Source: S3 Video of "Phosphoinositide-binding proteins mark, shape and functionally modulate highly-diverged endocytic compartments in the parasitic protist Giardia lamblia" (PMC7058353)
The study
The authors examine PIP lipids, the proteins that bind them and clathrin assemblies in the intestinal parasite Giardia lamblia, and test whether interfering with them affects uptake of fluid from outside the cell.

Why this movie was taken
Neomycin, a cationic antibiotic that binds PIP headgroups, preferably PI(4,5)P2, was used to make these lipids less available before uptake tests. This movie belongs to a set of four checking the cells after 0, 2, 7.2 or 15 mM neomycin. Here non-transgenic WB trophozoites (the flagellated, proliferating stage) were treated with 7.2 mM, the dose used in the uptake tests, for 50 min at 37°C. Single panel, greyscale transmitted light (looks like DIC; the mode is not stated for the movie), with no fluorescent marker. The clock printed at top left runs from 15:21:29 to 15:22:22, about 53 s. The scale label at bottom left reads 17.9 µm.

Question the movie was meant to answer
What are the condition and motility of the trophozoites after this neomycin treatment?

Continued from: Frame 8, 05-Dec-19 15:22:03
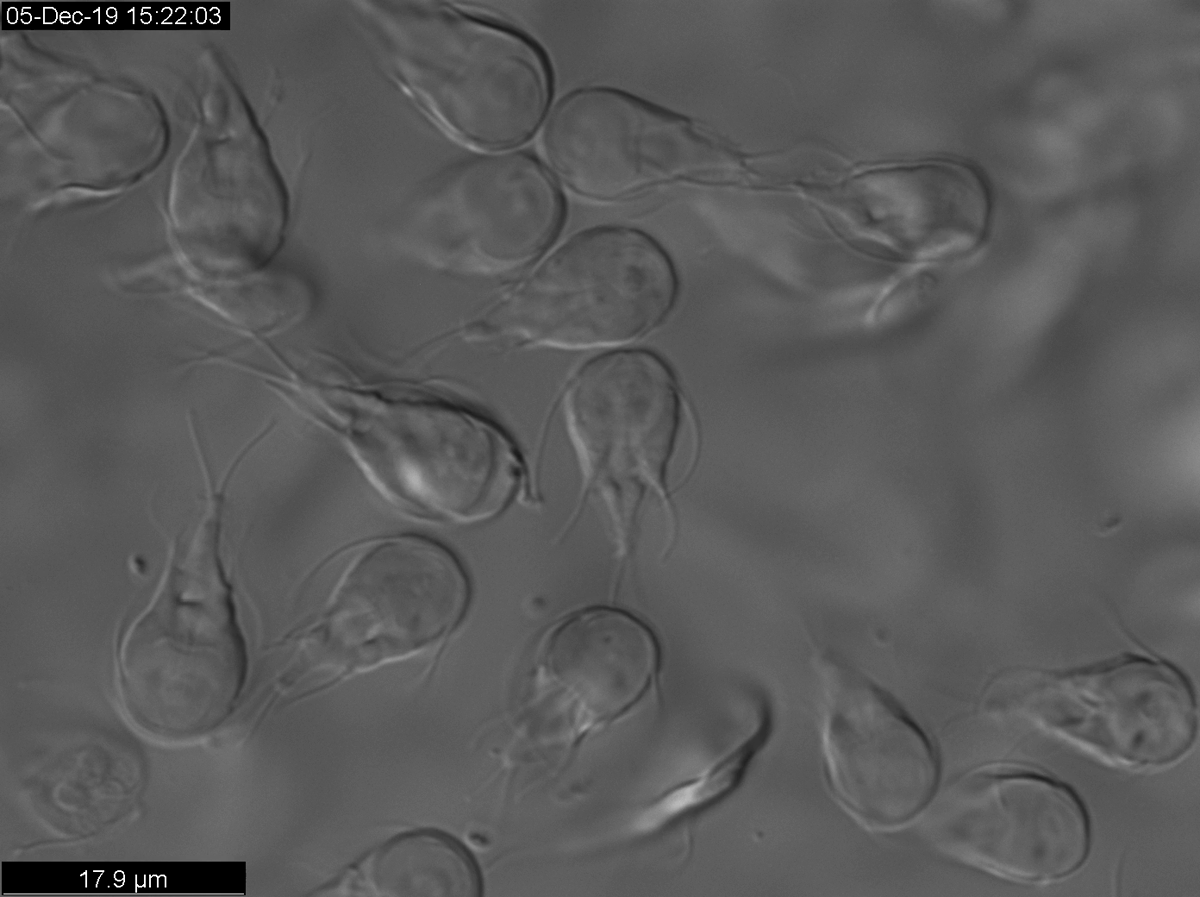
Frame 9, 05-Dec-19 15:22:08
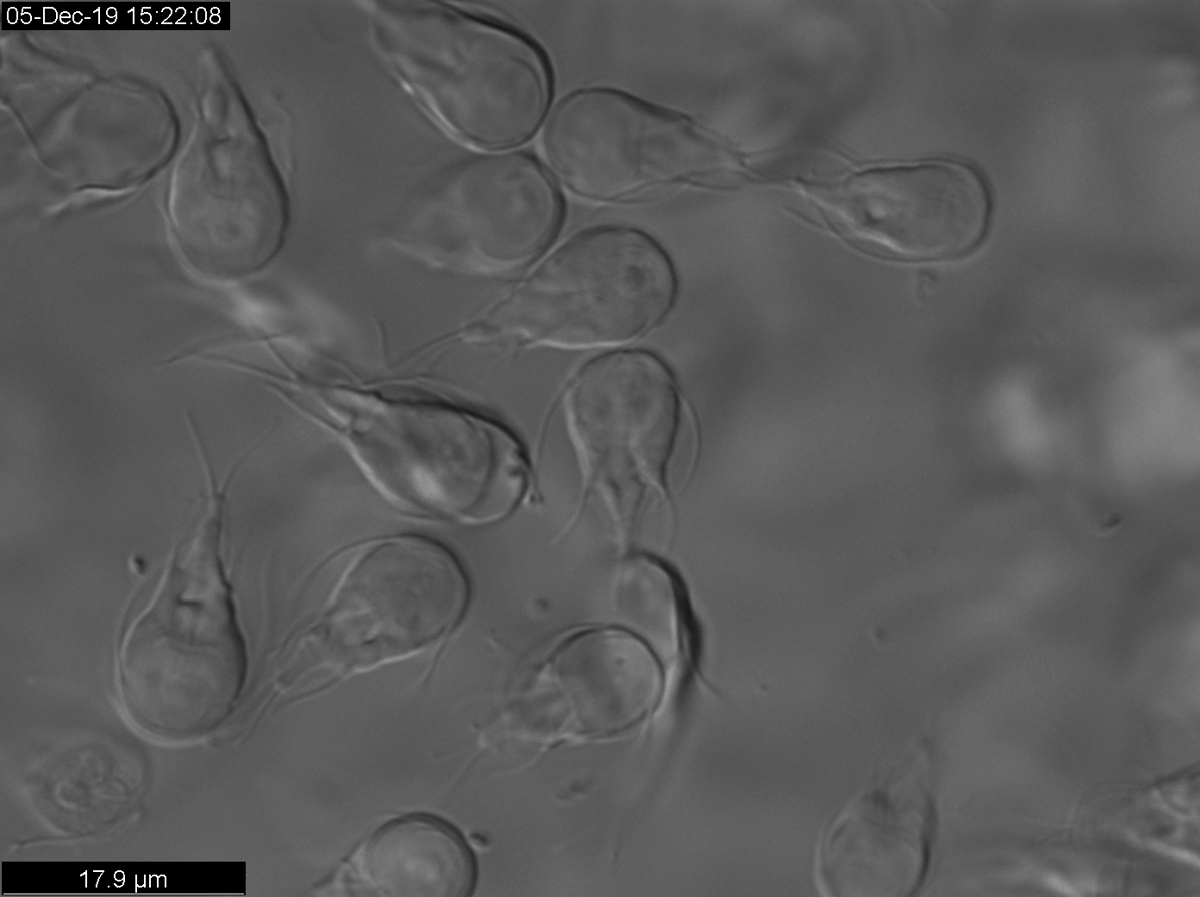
A free-swimming trophozoite crosses the attached layer here, good evidence that propulsion survives neomycin. The thin, curved cell appears to have turned and advanced its anterior about 14 µm in 5 s, ending wedged against the lower-central cell with its tail trailing. Net travel along its own axis, opposite to the drift of the loose cells on the right, argues for flagellar thrust over shared flow. The lower-central cell shifts about 1.5 µm away, probably nudged on contact.

On the right, the loose trophozoites keep moving together, some 6–10 µm toward the lower edge; one swings its tail and another is nearly gone. A shove or local flow still fits, since neighbours stay anchored.

The folded body in the upper-right cluster has left, completing that detachment, and its neighbour is uncovered with a smooth, intact outline. The spindle has rolled or slid off the upper-left teardrop, exposing two spots, probably nuclei. No in-focus cell shows new blebbing or lysis.

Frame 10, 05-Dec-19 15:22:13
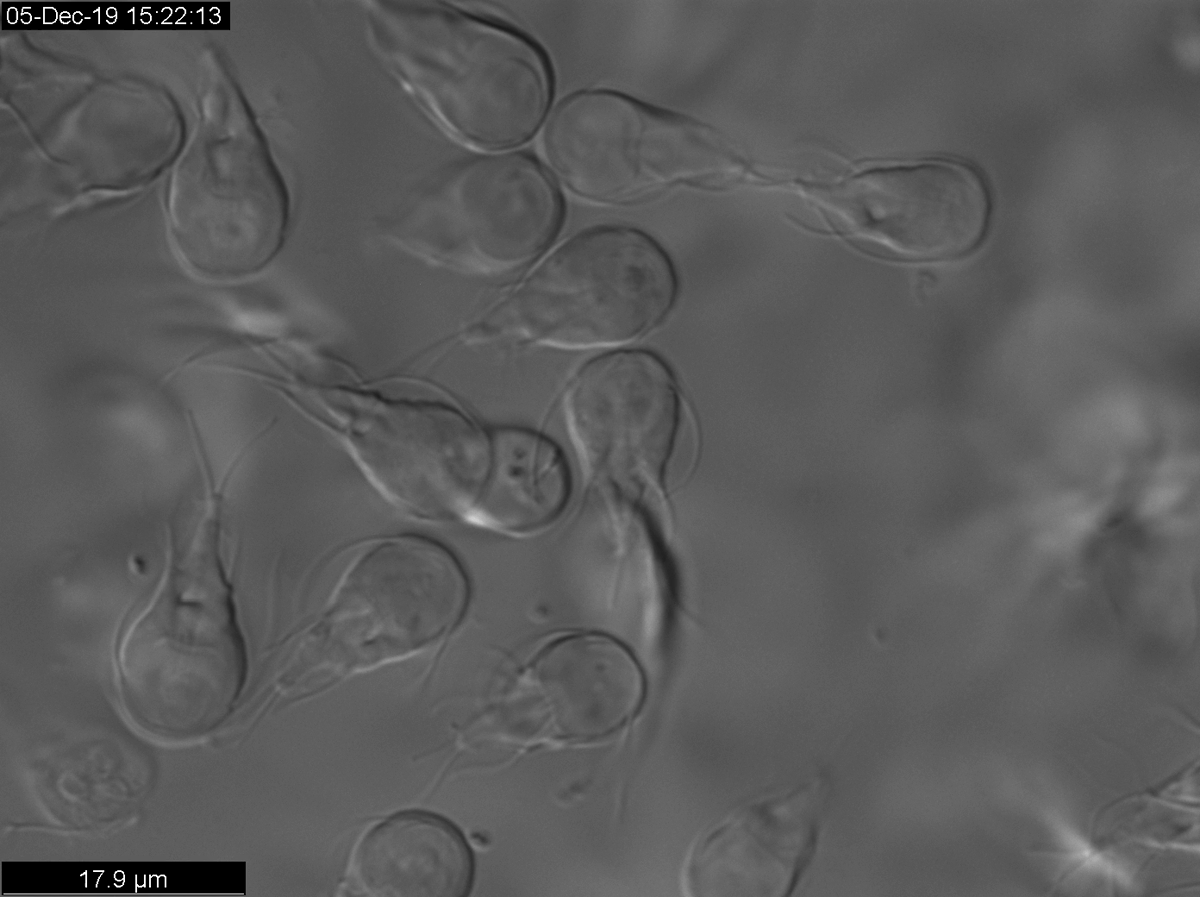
The free swimmer keeps advancing after its collision, so its flagella are probably still thrusting. The narrow, near edge-on cell moves about 4 µm headward, coming to lie across the tail of the trophozoite ahead, whose anterior stays fixed as expected with disc grip. The lower-central cell gives way by another 1–1.5 µm, apparently still in partial hold.

The body at the large trophozoite's anterior end now looks like a second cell: its folded edge opens into a smooth, rounded anterior with two dark spots, reaching about 3 µm further out. It probably rolled flat while sliding along its neighbour.

The loose cell at the lower edge travels about 9 µm, mostly sideways and toward the anchored group, whereas it had been heading toward the edge. That reversal weakens steady flow; jostling or changing local currents fit better. Blurred bodies shift overhead, while the tail-to-tail pair and most others hold station without new blebs or lysis.

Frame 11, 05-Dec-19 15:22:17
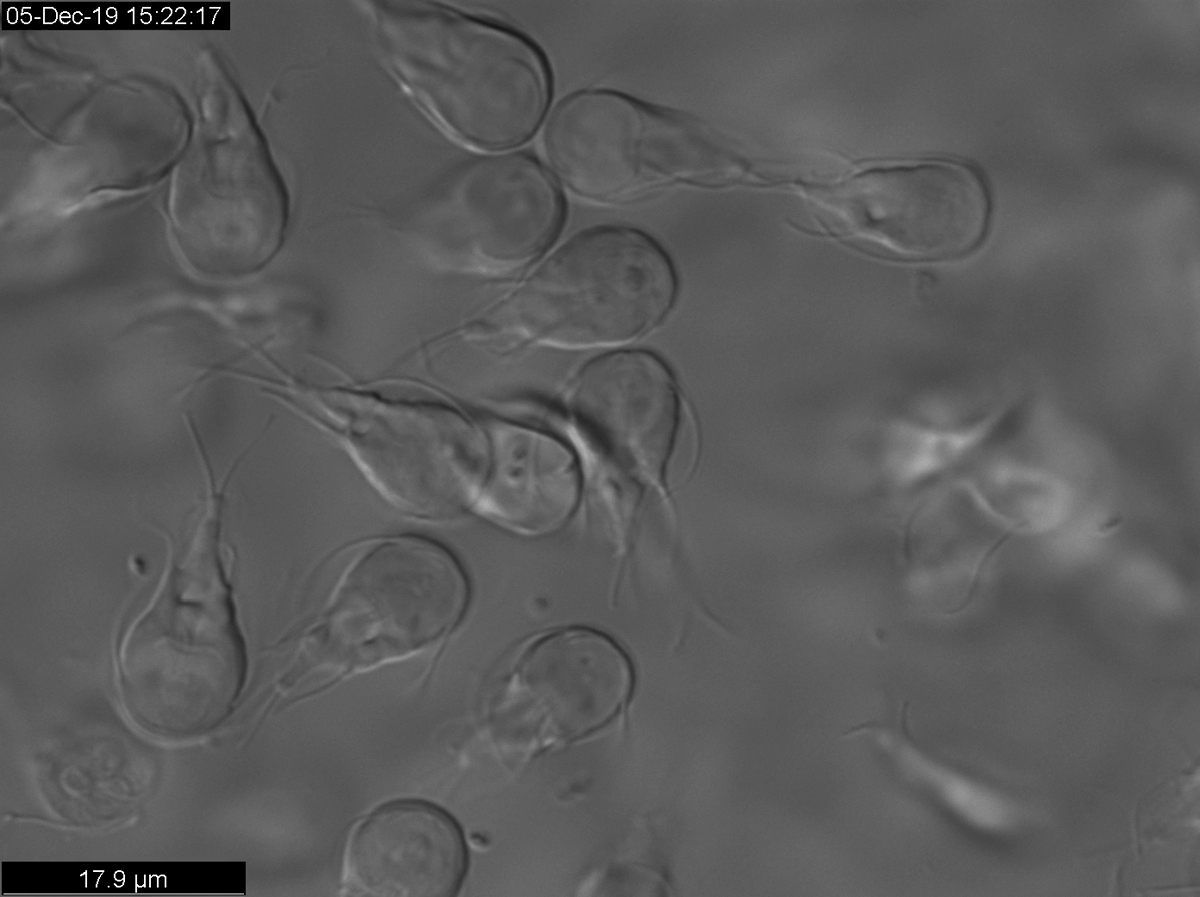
The narrow swimmer pushes on through the attached layer, which points to sustained flagellar thrust. The streak behind the trophozoite ahead is gone, and a dark, curved edge now lies across that cell's mid-body, reaching the two-spotted cell. This is most likely the same swimmer, advanced roughly 12–14 µm in 4 s and bending its course toward the large trophozoite: long flagella now extend past the crossed cell's tail, well beyond that cell's own, and they lie where the swimmer's trailing flagella should be if its anterior leads. The crossed cell's anterior does not move, consistent with firm disc grip. The two-spotted cell's rim extends about 1 µm while its spots stay put, more like tilting than travel.

The lower-central cell shifts about 1 µm and tips its tail out of focus, still pivoting on a partial hold. The loose cell at the lower edge continues about 9 µm in the same direction, nearly leaving view.

On the right, a near edge-on trophozoite with splayed tail flagella appears, and overlapping blurred bodies come close enough to focus to show flagella, supporting the view that the overhead traffic is trophozoites. Most anchored cells hold station, without new blebs or lysis.

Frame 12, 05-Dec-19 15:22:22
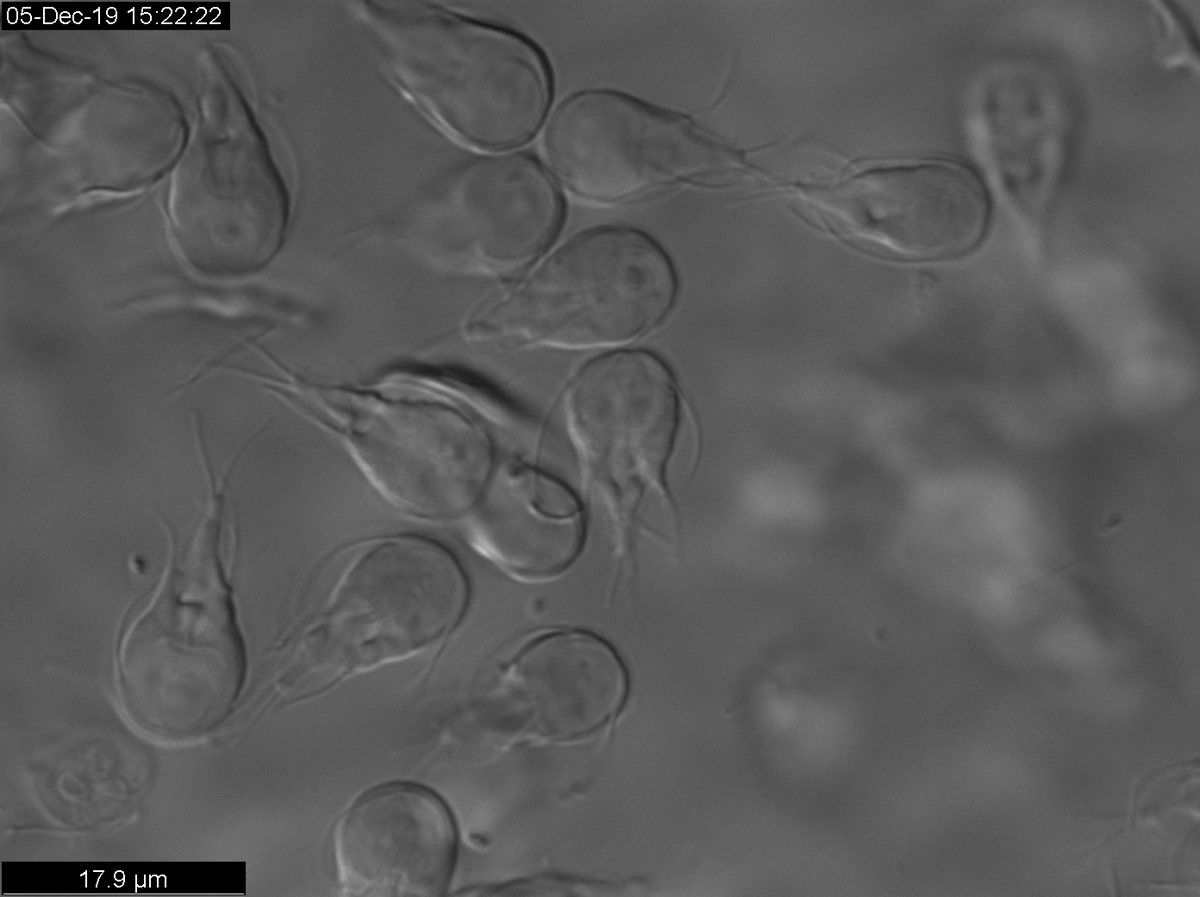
The trophozoites end the clip still attached and still motile, and the narrow swimmer has most likely kept going. The crossed cell in mid-layer is uncovered, smooth and intact, its anterior still fixed, which fits a maintained disc grip. The dark edge and long flagella that lay over it are gone, and a similar curved edge now lies along the large trophozoite's flank, about 9 µm further the way the swimmer was heading. Its course has bent but not reversed, as when a cell on its side swims in an arc. The two-spotted cell has moved about 3 µm away from that flank, curled its anterior margin and lost sight of its spots, probably by rolling, perhaps shoved as the swimmer passed. The large trophozoite beside it does not move, so these are separate cells with very different hold.

An anchored cell of the tail-to-tail pair has swung out a long flagellum, so bending continues, and a cell at the lower edge creeps about 1.5 µm headward. On the right, the edge-on trophozoite has left and another with a trailing tail has appeared near the upper edge, so overhead traffic persists.

Over 53 s, only the already rounded, granular body looks unhealthy. General damage therefore seems an unlikely cause of reduced uptake at this dose, although comparison with untreated cells is needed to detect subtler motility loss.

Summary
Giardia trophozoites grip surfaces with the ventral disc and move by flagellar beating. Neomycin should mask PIP headgroups, but this label-free movie cannot show that binding or fluid uptake.

Throughout 15:21:29–15:22:22, most trophozoites kept smooth teardrop outlines. About ten kept their anteriors within roughly 0.5 µm, consistent with disc grip, while some flagella changed posture. A minority were loosely held. One cell lying across the upper-right cluster swung round by 15:21:39 and had left by 15:21:53; a cell it had overlapped peeled away at 15:22:03–15:22:08. The lower-central cells pivoted and separated at 15:21:44–15:21:48. Cells to the right moved together from 15:21:53 and had largely cleared by 15:22:08, through a shove or local flow as much as their own propulsion.

The best case for swimming is the narrow trophozoite that reached the lower edge by 15:21:58, advanced into the layer by 15:22:08 and most likely curved on to the large trophozoite's flank by 15:22:22. Blurred bodies kept changing overhead, some recognisable as trophozoites. Only one rounded, granular body looked unhealthy, and it was already so at the start.

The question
After about 50 min in 7.2 mM neomycin, most trophozoites look structurally intact, many appear attached, and some can still swim. The movie answers the question partly: clearly for gross condition and retained motility, but not for normal motility. Comparing 15:21:29 with 15:22:22 shows preserved outlines without new blebbing or lysis. The swimmer (15:21:58–15:22:22) and changing flagella support continued activity. Holding station says little about the flagella, because Giardia with crippled beating can still stay attached (PMC3150270).

The companion movie without neomycin shows a similar mix: mostly anchored teardrops, one cell sliding and pivoting among them, edge-on swimmers and blurred traffic overhead. The 15 mM movie has more edge-on and curled bodies. Gross damage is thus an unlikely explanation for an uptake defect at 7.2 mM. Milder toxicity is not excluded: one field per dose and 5 s sampling leave beat frequency, swimming speed, attachment strength and viability unmeasured.

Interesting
1. Firmly and loosely held trophozoites lie side by side. The loose ones may be skimming before a full disc seal, a known early stage of attachment (PMC3150270), may have settled on neighbours, or may respond differently to neomycin. A loose cell in the untreated movie shows that the drug is not required. The difference in movement is clear; its cause is not. Disc-focused imaging under calibrated flow, across the dose series, would test this.

2. A body beneath the upper-left teardrop alternates between a narrow spindle (15:21:44, 15:22:22) and a tapered cell (15:21:58) while staying nearby. It is probably a trophozoite rolling in place, perhaps tethered by its tail or flagella, or with impaired propulsion. Confidence is moderate. High-speed three-dimensional imaging with labelled flagella, with and without neomycin, would separate these.

3. A second anterior stays against the large trophozoite until 15:22:08, then slides well beyond it by 15:22:22 while the large cell's own anterior stays fixed. Stacking is likeliest; late separation of daughter cells is possible, with low confidence. Longer imaging with membrane, nuclear and disc markers would show whether the cells share a connection.

